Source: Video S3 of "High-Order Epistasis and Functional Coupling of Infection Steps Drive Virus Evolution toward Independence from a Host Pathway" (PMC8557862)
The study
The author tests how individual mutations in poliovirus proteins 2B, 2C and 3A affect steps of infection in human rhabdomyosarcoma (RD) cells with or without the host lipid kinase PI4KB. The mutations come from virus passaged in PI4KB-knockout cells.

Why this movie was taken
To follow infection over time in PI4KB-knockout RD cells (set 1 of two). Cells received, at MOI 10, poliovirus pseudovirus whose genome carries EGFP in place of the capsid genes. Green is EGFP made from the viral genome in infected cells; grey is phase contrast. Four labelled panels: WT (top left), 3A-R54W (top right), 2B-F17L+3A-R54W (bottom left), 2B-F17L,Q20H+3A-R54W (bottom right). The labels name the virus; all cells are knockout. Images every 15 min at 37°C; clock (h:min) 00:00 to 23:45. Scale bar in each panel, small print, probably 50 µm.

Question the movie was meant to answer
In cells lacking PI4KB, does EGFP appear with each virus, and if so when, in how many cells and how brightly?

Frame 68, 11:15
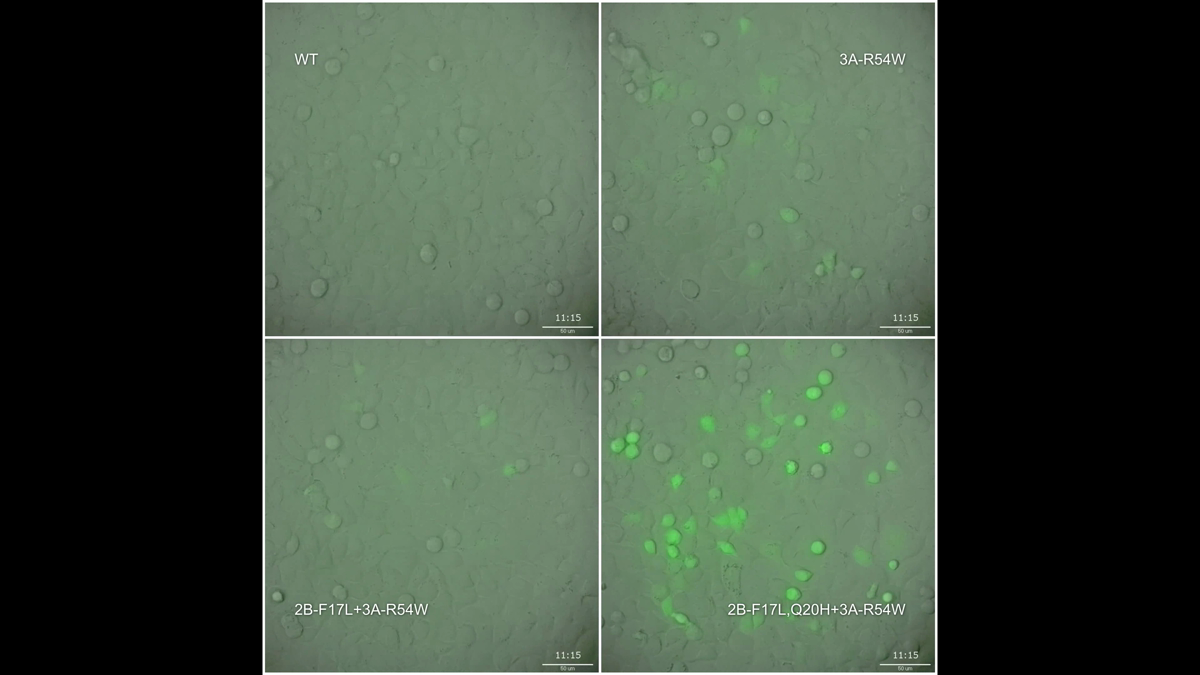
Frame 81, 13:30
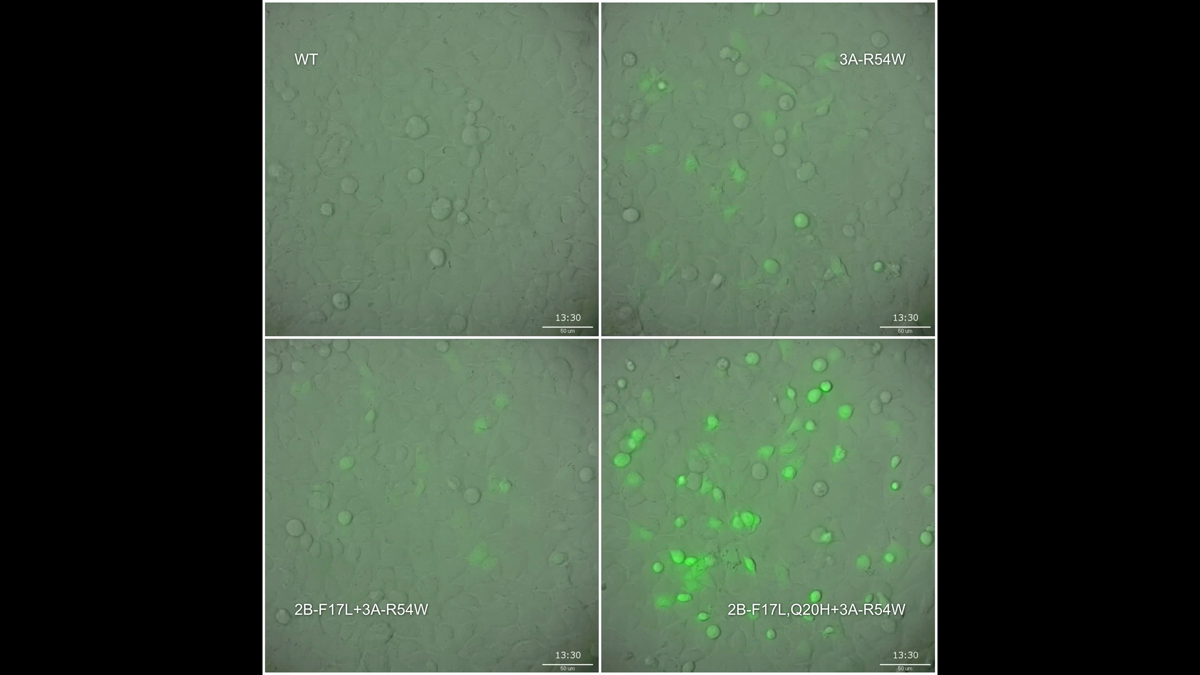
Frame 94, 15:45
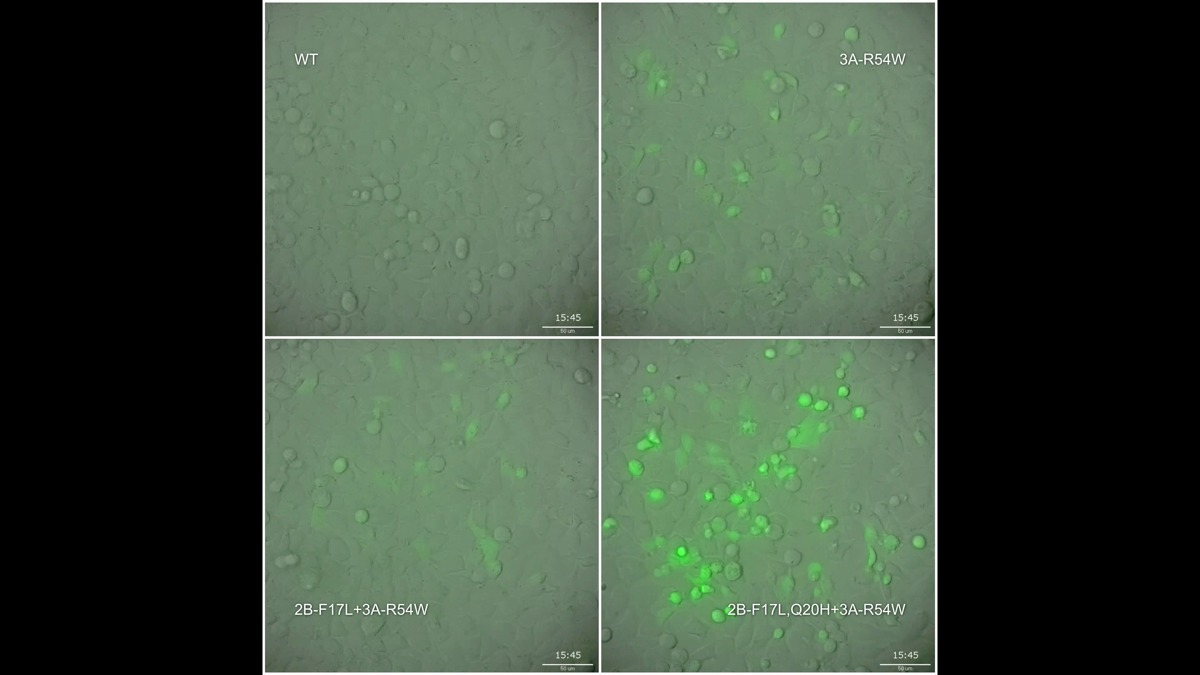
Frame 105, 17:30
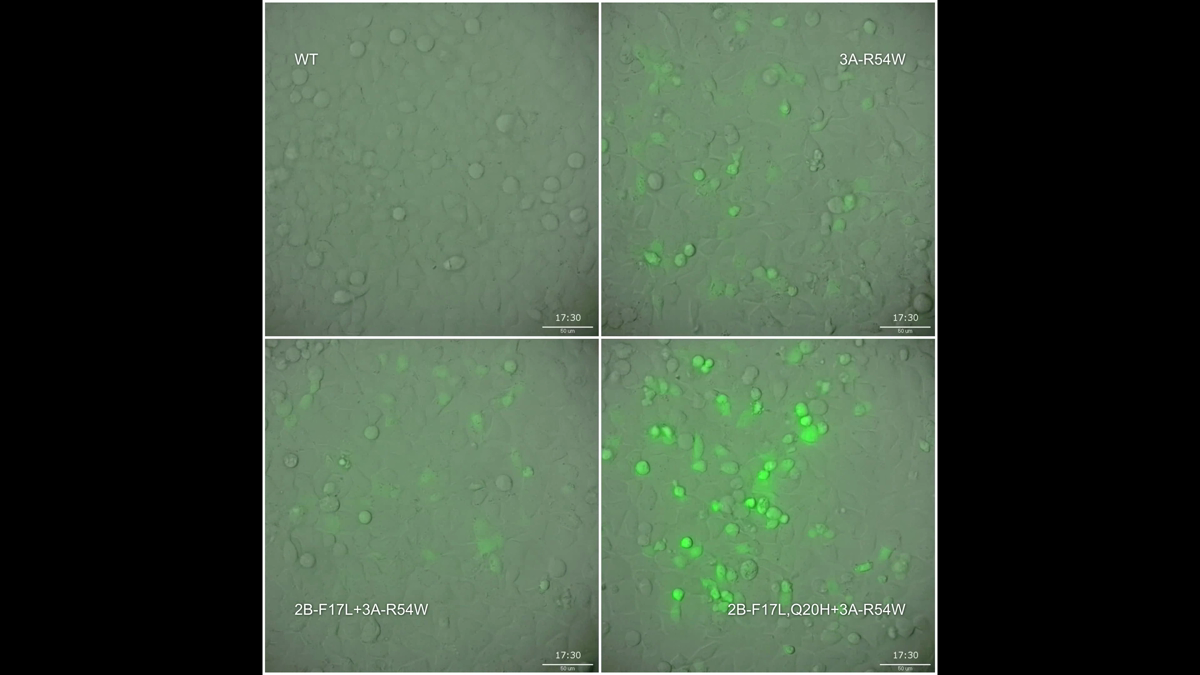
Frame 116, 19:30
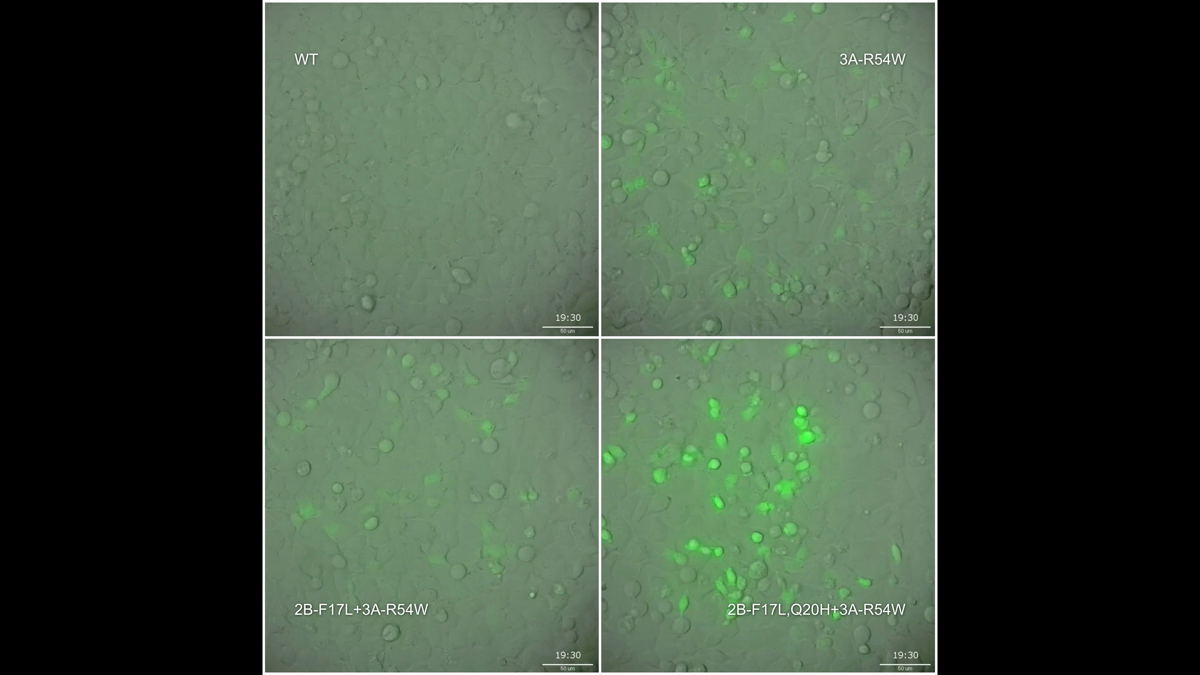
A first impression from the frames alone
Late EGFP-positive cells keep surfacing where earlier ones were lit, although the capsid-less genome should not spread. Frames: lit cells form patches and, around 15:30-16:15, a diagonal band. Isolated lit cells near the outer edge up to about 15:45 mostly fade without replacement, while flat newcomers continue to surface among old balls and debris in the centre through 23:45. Established: the genome lacks capsid genes, so packaged spread needs capsid supplied from elsewhere; enterovirus RNA can travel in extracellular vesicles. Inference: the clustering may reflect related cells that share a permissive state, uneven inoculum, signals from dying neighbours, or rarely local transfer of viral RNA or EGFP. The sheet background is also brightest centrally, so uneven excitation could hide edge cells. The timing relative to distance from earlier lit cells is not explained by the background.

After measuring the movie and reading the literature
Late green cells show no sign of spread
Cells keep turning green all day although this virus genome cannot make its shell, but in this sheet the 21 newcomers that could be tested were no closer to cells already green than chance, which fits slow or late first infections better than spread from neighbours.

The genome in this movie carries EGFP instead of its capsid genes, so an infected cell should not pass it on. The first reader saw late green cells gathering where earlier ones had been. Two limits come first: transfer to touching cells was not tested, and nearness to cells already dead was tested only with low power.

Late lighting is real. Of 24 late candidates examined as time strips, six clearly change from dark to green between 15 and 22 h; others are movers, fragments or unclear. The automatic count is 62 onsets, 22 at or after 12 h. Lit cells reach about 50 by 12 h and stay level.

The gathering is not supported. I asked whether each onset lies closer to cells already lit for 4 h than random detectable spots do. Chance gives 0.5; planted spread gives 0.28. The 21 testable onsets gave 0.57 +/- 0.05. Outer lit cells do not vanish: 8-13 remain from 10 h on. The right third is sparse both early and late, and close pairs are slightly in excess (p=0.06), so mild patchiness remains possible. The diagonal band is visible, but I have not shown what made it; moving and piled cells are one likely part.

In the four movies, 11 of 11 EGFP-expressing panels have late onsets, PI4KB-positive cells included; WT virus in knockout cells has none. Uncorrected tests suggested clustering in set 2, most of which disappeared when dark edges were masked. One panel, movie 2 top, stayed at 0.43 where planted spread gives 0.40, so it cannot exclude spread; two RD(WT) panels also gave uncorrected p values of 0.015 and 0.035 in a permutation test.

The likely account is asynchronous first infection. This is inferred. Virus was added on the microscope at MOI 10 and no wash is mentioned. The nearest paper opened reports that start times of poliovirus in single cells seem set by cellular factors. Fig 3 plots infected cells rising to about 20-22 h in knockout cells, so continuing onset is in the paper; position is not.

Vesicle transfer of capsid-less replicons is published for flaviviruses. Three searches found no poliovirus case, which is weak evidence. Entry-blocking antibody and marked uninoculated cells are the missing tests. What is left is an ordinary finding.

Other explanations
1) Patchy permissiveness, relatedness or uneven inoculum. For: right third sparse early (7 of 40) and late (5 of 22); excess close pairs p=0.06, a check. Against: no excess of close pairs in the six other panels tested. Lineage not traced. Can coexist with the best explanation; 0.4 as a contributor.
2) Movement, rounding and piling produce apparent newcomers and the band. For: many late tracks are movers, edge entries or fragments; sheet drift. Against: six clear dark-to-green strips. 0.5 as a contributor; cannot explain all.
3) Uneven excitation. For: falloff 28 to 16, and masking dark corners removed most apparent clustering in set 2. Against: edge cells are still detected after correction. Contributor only.
4) Capsid-free RNA transfer or EGFP transfer. For: vesicles transfer flavivirus replicons. Against: position test negative in this panel. Untested: touching cells, long range, dead former neighbours; not excluded in movie 2 top. 0.03.
5) Packaging by leftover capsid or helper virus: no direct test; the position result argues only against local spread. 0.02.
6) Signals from dying neighbours: same position result argues against a local effect, but dead neighbours were tested only with low power. 0.05.

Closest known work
Nearest: PMC8100109 (opened, passages), single poliovirus-infected cells in microwells; starting and midpoint times vary and seem set by cellular factors. Same: cell-to-cell variation in onset. Differs: isolated cells, no position question. PMC8557862 (source, opened): same experiment, onset over time plotted, no spatial analysis. PMC11054737 (opened, passages): vesicles carry capsid-less JEV and dengue replicons between cells; different viruses, purified vesicles. PMC7224179 (opened, passages): poliovirus vesicles carry virions, RNA and replication proteins; complete virus. PMC6961726, PMC7695210, PMC12846536: search summaries only. Left as new: only a negative position test on these movies, which is a check and not a discovery.

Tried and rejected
Rank test without detectability mask: movie 4 bottom 0.32 +/- 0.04, movie 2 top 0.38 +/- 0.04, movie 4 top 0.44 and movie 2 bottom 0.47 looked like clustering. With dark edges and labels masked: 0.51, 0.43, 0.63 and 0.70. Movie 2 bottom now points the opposite way, and its change shows that the estimates depend on the mask. Space-time permutation: two RD(WT) panels gave p=0.015 and 0.035 at 5-12 h lag among 14 tests, and with another radius and lag RD(WT) panels gave p=0.05-0.07; none survives correction and no knockout panel repeats it at this lag. One knockout panel gave p=0.06 at 2-6 h within 50 px (3A-R54W). An unmasked run pooled knockout movie 3 at 0.497 +/- 0.033, n=63, and RD(WT) movie 1 at 0.517 +/- 0.023, n=108. Early CSR runs gave 0.43-0.61. Block matching was too weak for lineage. Errors treat onsets as independent.

